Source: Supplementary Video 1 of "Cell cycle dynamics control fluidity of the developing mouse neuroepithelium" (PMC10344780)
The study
The authors combine clonal labelling, live imaging, laser cuts and a computer (vertex) model of the apical cell surfaces to study how cells are arranged and rearrange in the neuroepithelium of the developing mouse spinal cord.

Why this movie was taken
To follow the outlines of neuroepithelial cells over short times, so that cells can be segmented and individual cell edges tracked. The tissue is from an untreated mouse embryo at embryonic day 8.5 expressing ZO1–GFP (green), which marks tight junctions and so outlines each cell at the apical surface. Whole embryos were held under a coverslip in culture medium and imaged on a confocal microscope (40× water objective, z slices 0.75 µm apart). Single panel; whether a frame is one plane or a projection is not stated, nor is the tissue orientation. The printed clock runs from 00:00 to 30:00 (read as min:s), 73 frames, so about 25 s per frame. Scale bar 10 µm.

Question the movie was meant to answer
How much, if at all, do the lengths of individual cell edges vary over minutes?

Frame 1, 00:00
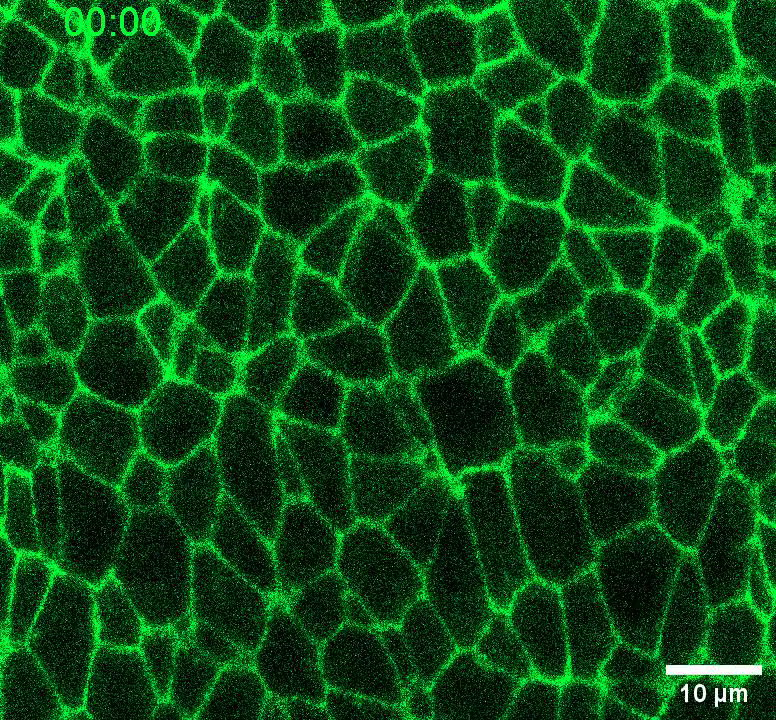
The apical surface of the neuroepithelium is a closed sheet of cells, each ringed by tight junctions that ZO1–GFP outlines. ZO1 is a scaffold linking these junctions to the actin cytoskeleton. In this pseudostratified tissue, each tall, thin cell exposes only a small apical face, while its nucleus moves up and down with the cell cycle and rounds up apically for mitosis. From other epithelia, the length of a shared edge reflects actomyosin contraction along it, adhesion, and the pull and pressure of neighbouring cells. If an edge shrinks to a point and a new one grows across it, the cells exchange neighbours. The experiment asks whether edge lengths fluctuate enough over minutes to make such exchanges possible.

At the start, the sheet is continuous but irregular: apical faces range from about 3 to 11 µm across, and many-sided cells sit beside slender or triangular ones. Face size alone cannot show which cells are near division: in the flat mouse posterior neuropore, mitotic cells have apical faces about 41% smaller than other cells, whereas in the convex midbrain they are larger (PMC10570144). Many edges are fairly straight, suggesting tension, and some are very short, with ZO1 concentrated where several cells crowd together. Those crowded vertices could be exchanges in progress, stable multicellular junctions or small cells entering or leaving the surface; one frame cannot distinguish them.

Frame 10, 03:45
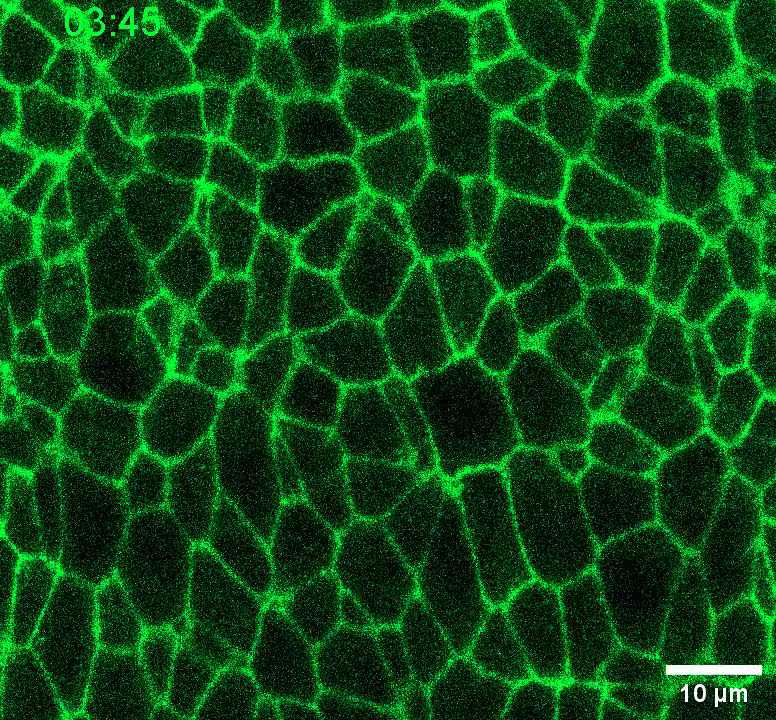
The neuroepithelium keeps its overall cell arrangement while individual apical faces adjust: over almost four minutes most cells hold the same neighbours, and most long ZO1-lined edges shift only slightly. The clearest change is local. A large cell loses about a quarter of its apical face, from about 46 to 34 µm², and the small, triangular cell beside it widens a little over the second half of the interval as their shared junction moves in the same direction. The triangle gains far less than the large cell loses, so the large cell is probably narrowing apically on its own account rather than only being pushed aside. In the nearby crowded cluster, one small angular cell becomes rounder, while the dense ZO1 vertex beside it persists.

Such gains and losses probably reflect shifting actomyosin pull, or cells widening and narrowing apically as their nuclei move below; a slight focus change over a curved surface could contribute. I see no clear case of an edge shrinking to a point and reopening across it. So far, some edges are mobile over minutes, but the crowded vertices appear persistent rather than quickly resolving.

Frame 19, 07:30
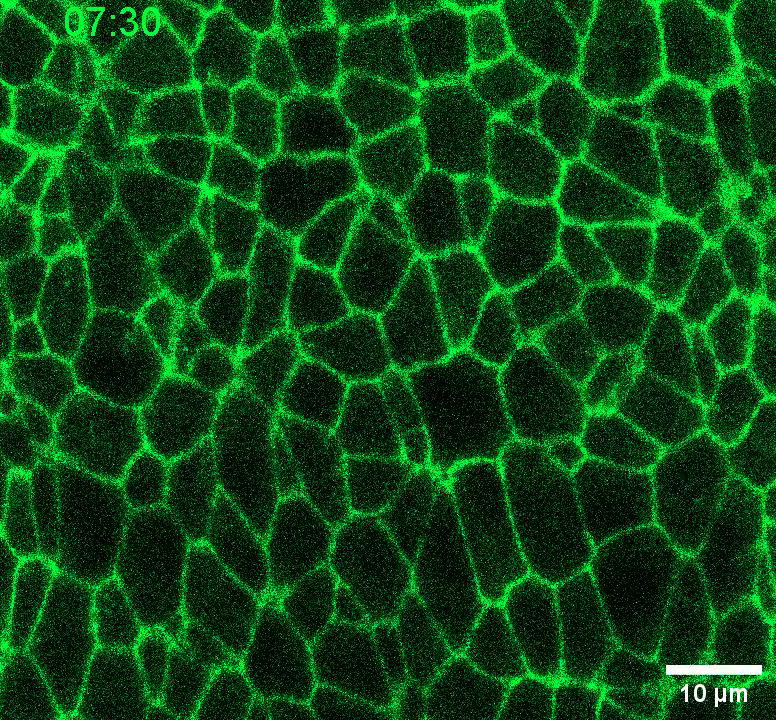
The neuroepithelium keeps most of its neighbours, but some contacts start to give way. The large cell that was narrowing continues to lose apical face, from about 34 to 24 µm², and its corner draws away from the neighbour it touched along an edge of nearly 3 µm. By 07:30 that contact is gone, with hazy ZO1 and perhaps a minute face lying between them. Sustained apical constriction would do this, though tilt of the surface could add to the haze.

Elsewhere the changes are in short edges. Below the wedge-shaped cell that points up at the large, dark-centred cell, the short edge it shares with the cell beneath shortens from about 1.2 µm to less than 1 µm. Above the dark-centred cell's large neighbour, a dense ZO1 patch where four cells crowd together begins to split in two. A small oval cell on that side becomes slightly flatter without losing area.

Beside the dark-centred cell, the slender cell holds a tiny compartment at one end, already outlined at the start, which broadens. It may be a small apical ending of another cell. Most long edges change little.

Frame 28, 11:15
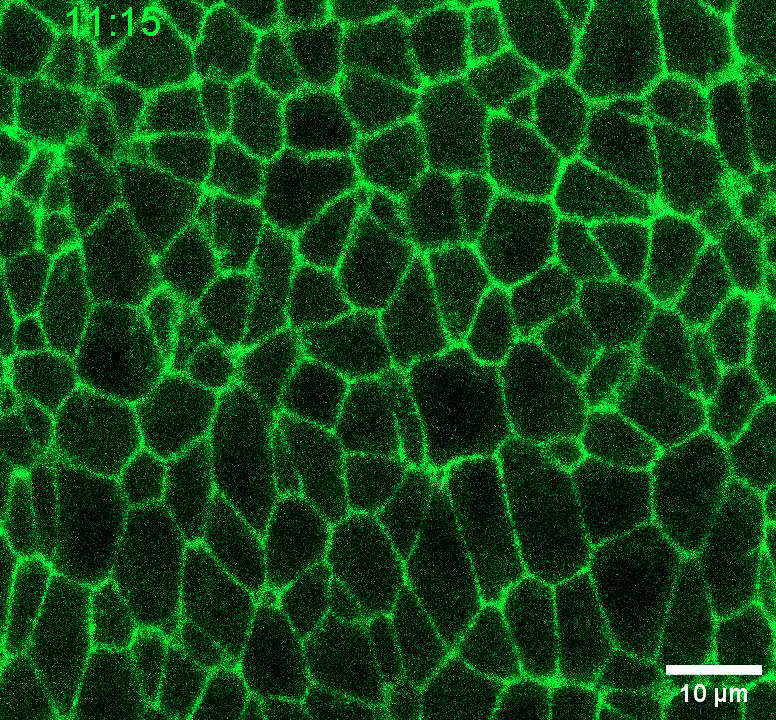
One short edge of the neuroepithelium now disappears. Below the wedge-shaped cell that points up at the dark-centred cell, the edge it shared with the cell beneath shrinks to a four-way vertex between about 08:45 and 11:15. This is the first half of a possible neighbour exchange. In other tissues such vertices can stall for 15–40 min or restore the old edge (PMC11500814), so the outcome is open.

Above the dark-centred cell's large neighbour, the dense ZO1 patch separates further into two vertices joined by an edge approaching 2 µm, so two cells are gaining a contact that could not be resolved before. A large face above the dark-centred cell loses about a tenth of its area, from roughly 49 to 44 µm², as expected if it constricts apically.

The small oval cell keeps its area and continues to flatten slowly, with no return to its earlier shape. The cross-edge in the slender cell beside the dark-centred cell fades by about 09:30, leaving one long face; focus or loss of a small apical ending could explain this. One dense vertex lower in the sheet shows a minute ZO1-ringed gap about 2 µm across.

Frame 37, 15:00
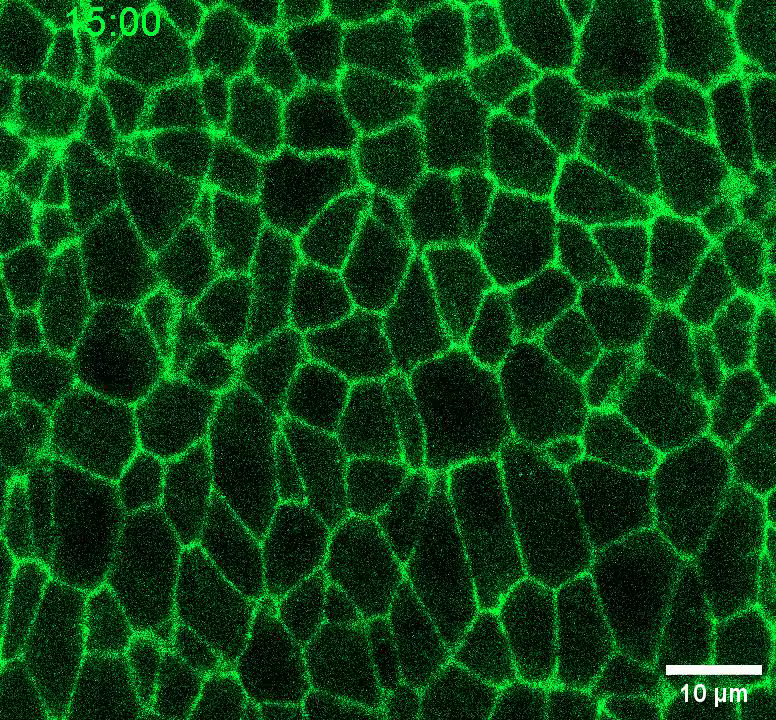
The neuroepithelium begins to grow new edges. At the four-way vertex below the wedge-shaped cell, a new edge of up to about 1 µm appears by 15:00 at right angles to the one that vanished, so the cells to either side now touch. At the wedge-shaped cell's other end, the dense ZO1 vertex that capped it opens from about 12:30: two vertices separate by about 1.5–2 µm, and the wedge now borders the dark-centred cell along a short edge. Near the dense ZO1 cluster at the edge of the field, another short edge contracts to a four-way vertex. Exchange therefore occurs at several places, each starting from a very short edge or crowded vertex, as expected if tension fluctuations only need to close a small gap.

The slender triangular face between a tall cell and its narrower neighbour is sharper and slightly wider at its base, but it was already a closed triangle at the start, so this is not a newly opened face. The large face above the dark-centred cell keeps shrinking slowly. The small oval cell starts to lose area. A pair of minute ZO1-ringed faces becomes visible where the earlier constricting cell lost its contact.

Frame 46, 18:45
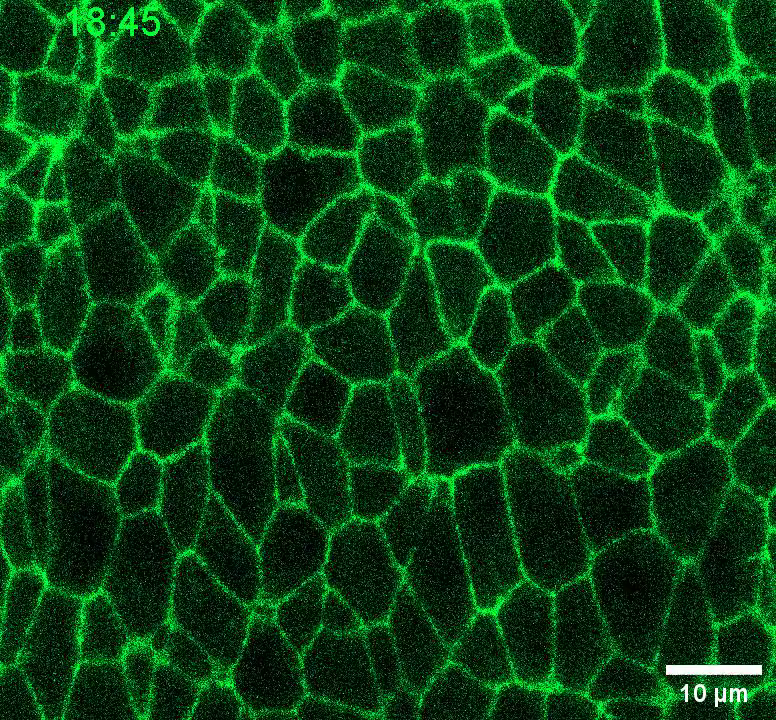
The neuroepithelium completes a neighbour exchange. Below the wedge-shaped cell, the new edge lengthens to about 1.5 µm by 18:45 and separates the two cells that shared an edge at the start. The wedge's upper end holds its new border with the dark-centred cell, now about 2 µm. So one cell has changed contacts at both ends within 19 minutes, without any visible break in the ZO1 belt.

The strongest change in area is in the large face above the dark-centred cell, which falls from about 41 to 31 µm² and becomes hazier with ZO1. It is probably constricting apically, and its smaller neighbours spread into some of the space. The crescent-shaped corner face on one side barely changes in area.

The small oval cell goes on narrowing, to about 7 µm² from 9 µm² at the start, with a denser ZO1 junction at one end; this has been a steady loss since about 12 min rather than a fluctuation. The minute ringed gap lower in the sheet persists, so it is probably a tiny apical face rather than a loosened vertex. The sheet has lengthened about 3% along one axis, although a change of tilt could contribute.

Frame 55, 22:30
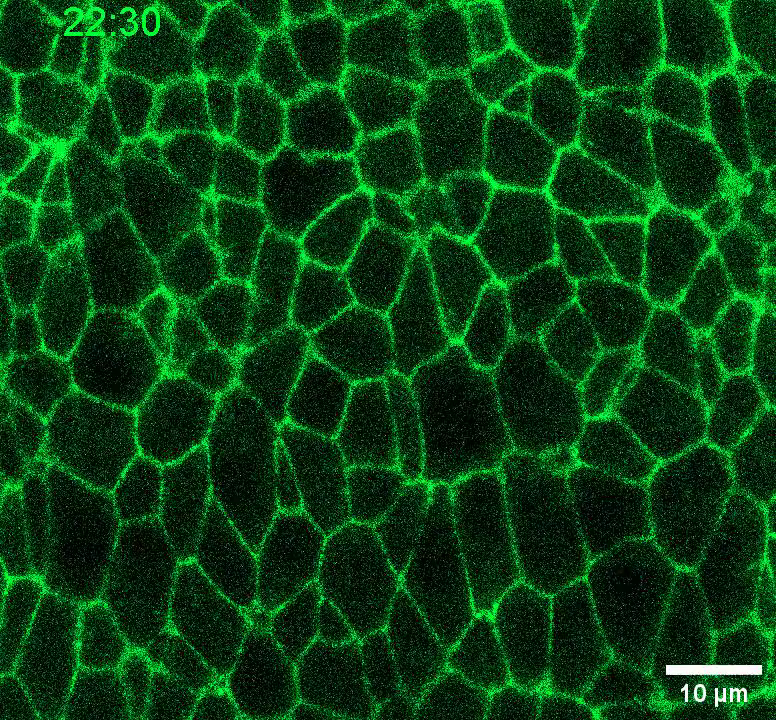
The neuroepithelium makes a second exchange while one cell constricts strongly. Near the dense ZO1 cluster at the edge of the field, the four-way vertex opens into an edge of about 1.5 µm by 22:30, at right angles to the short edge that collapsed around 11–12 min. The first exchange holds, its new edge reaching about 2 µm, and the border between the wedge-shaped cell and the dark-centred cell lengthens to about 2.4 µm and becomes continuous.

Above the dark-centred cell, the constricting face falls from about 31 to 21 µm² and turns into a hazy patch of ZO1. The blunt end of the cell below is drawn up into a point from about 20:50, while the crescent-shaped corner face beside the patch enlarges. Several cells now nearly meet there because the cell between them is shrinking, which is different from an edge collapsing between two cells. Actomyosin contraction is the likely cause; a nucleus moving away from the surface, or tilt, could contribute.

The small oval cell shrinks further, to about 6 µm², and its interior fills with ZO1 haze. Most larger cells in the lower sheet barely change shape.

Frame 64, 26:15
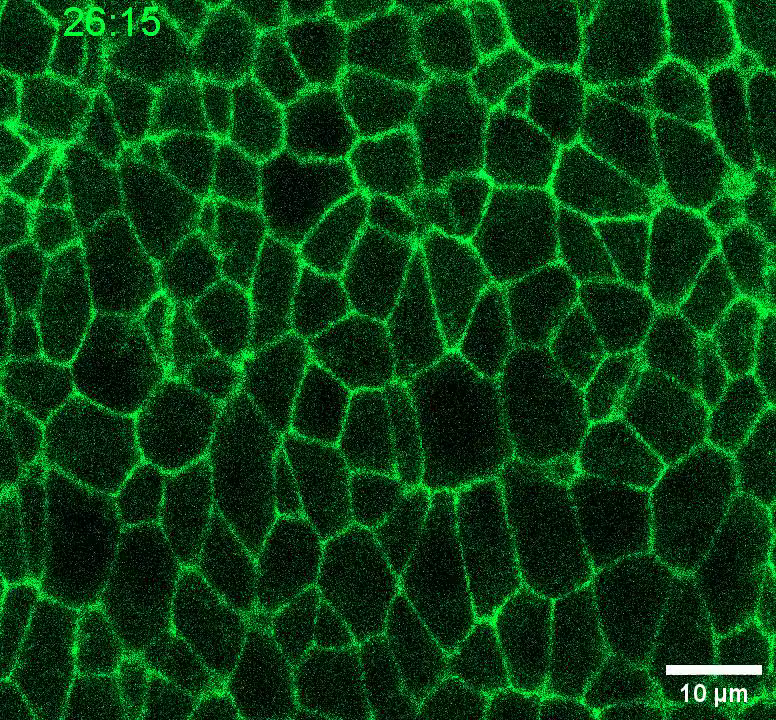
The neuroepithelium keeps both of its exchanges, and their new edges are stable or growing: about 2.2 µm below the wedge-shaped cell and about 1.6–1.8 µm near the edge of the field. Neither swings back, so these are lasting changes of neighbours over the minutes available. Up and to the side of the dark-centred cell, the edge that opened from a dense ZO1 patch lengthens from about 3 to almost 4 µm, one of the largest gains by an edge in the sheet.

The constricting face above the dark-centred cell slows, from about 21 to 18 µm², and remains a hazy patch with no new edge across it. The crescent-shaped corner face beside it goes on enlarging, and the tapered cell keeps its point. The neighbours are therefore taking over the space the constricting cell gives up.

A narrow face squeezed beside a small cell shows a fainter double outline, but its two borders stay about 1 µm apart, so its width probably has not changed. The small oval cell stays at about 6 µm², and the triangular sliver stays open. The dark-centred cell is widening, from about 108 to 114 µm².

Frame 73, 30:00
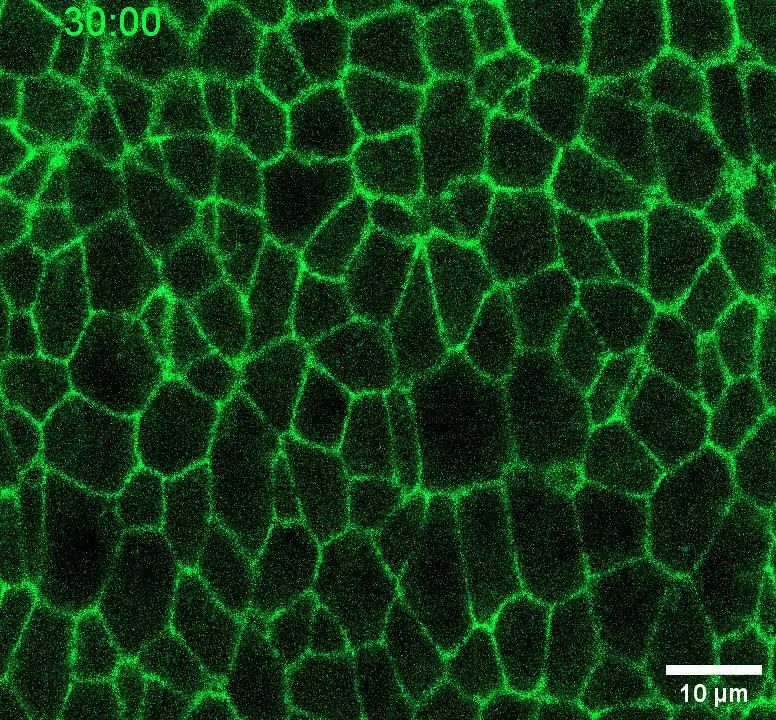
The neuroepithelium ends with at least two completed neighbour exchanges still in place: the new edges below the wedge-shaped cell and near the edge of the field each measure about 2.3 µm. The wedge's border with the dark-centred cell reaches about 3 µm, and the edge that opened from the dense ZO1 patch stays at about 3.5 µm. Short edges and crowded vertices are therefore where this sheet changes its contacts.

Above the dark-centred cell, the constricting face has shrunk to about 15 µm², while the crescent-shaped corner face has grown to about 19 µm². The narrow squeezed face shows a crisper double outline from about 28:20, but its width is the same, so focus explains the change best. The small oval cell remains at just over half its starting area, with ZO1 haze inside. The dark-centred cell widens to about 124 µm² and its border with its large neighbour fades, more likely through focus than junction loss.

Over 30 minutes the sheet lengthens about 7% along one axis, with most long edges and contacts kept. Fluctuating tension could drive this, but a slow stretch or change of tilt of the tissue could contribute.

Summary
The neuroepithelium is a continuous sheet whose apical faces are joined by ZO1-containing junctions. Elsewhere, actomyosin tension, adhesion and nuclear movement are known to set edge lengths in such sheets; none was measured here. From 00:00 to 30:00 most cells kept most of their neighbours, but at least two neighbour exchanges ran to completion.

In the clearer one, below a wedge-shaped cell that points up at the dark-centred cell, an edge of about 1.5 µm collapsed to a four-way vertex between 08:45 and 11:15, and a new edge grew at right angles from about 12:30–15:00 to 2.3 µm. Near the edge of the field, a second short edge collapsed around 11–12 min and a new one opened between about 19 and 21 min. Two dense ZO1 vertices also resolved into edges of about 3 and 3.5 µm: one gave the wedge-shaped cell a border with the dark-centred cell, the other lies above that cell's large neighbour.

Some cells narrowed steadily. A large face above the dark-centred cell shrank from about 53 to 15 µm², another from 46 to about 20 µm² within 15 min, and the small oval cell from 9.4 to 5.4 µm², mostly after 12 min. The triangular sliver was open throughout.

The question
Edge lengths do vary over minutes. Among edges present throughout, the variation about a steady trend is about 0.2 µm for most lengths, so it is about 13% of the length for edges under 2 µm but only about 4% for edges of 5–7 µm. Over 10 min edges differ by about 0.3–0.5 µm, two to three times the scatter over about a minute, so this is not measurement noise alone. The typical net change over 30 min is 0.5–0.8 µm. Short edges are therefore close enough to zero for ordinary variation to remove them, and some did vanish and were replaced.

The movie answers the question: edges vary enough for neighbour exchange. Thirty minutes of one field still cannot give a reliable exchange rate, and no perturbation tests the cause.

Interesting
1. The large face above the dark-centred cell lost about 70% of its area and turned hazy. It may be constricting for mitosis: chick spinal neuroepithelial cells constrict over the 30 min before anaphase, and mitotic cells in the mouse posterior neuropore have small faces (PMC10570144). It could instead be leaving the surface, or its nucleus may be moving away. I am confident of the shrinkage, not its cause. Nuclear and membrane labels in 3D would test this.

2. Dense ZO1 spots had different fates: two became new edges, one kept a ringed gap about 2 µm across, and the cluster near the edge of the field persisted. In other tissues four-way vertices can stall for 15–40 min (PMC11500814); here the clearer one lasted a few minutes and the other about 7 min. Myosin imaging with a tricellular-junction marker would show what decides the outcome.

3. The sheet lengthened about 7% along one axis, mainly after 11 min, with little change across it. Two new edges grew along that axis and two across it, so the exchanges share no obvious direction. Growth, relaxation under the coverslip or a change of tilt could explain the stretch. I am confident of it in the image, not of its origin. A 3D surface reconstruction would separate these.

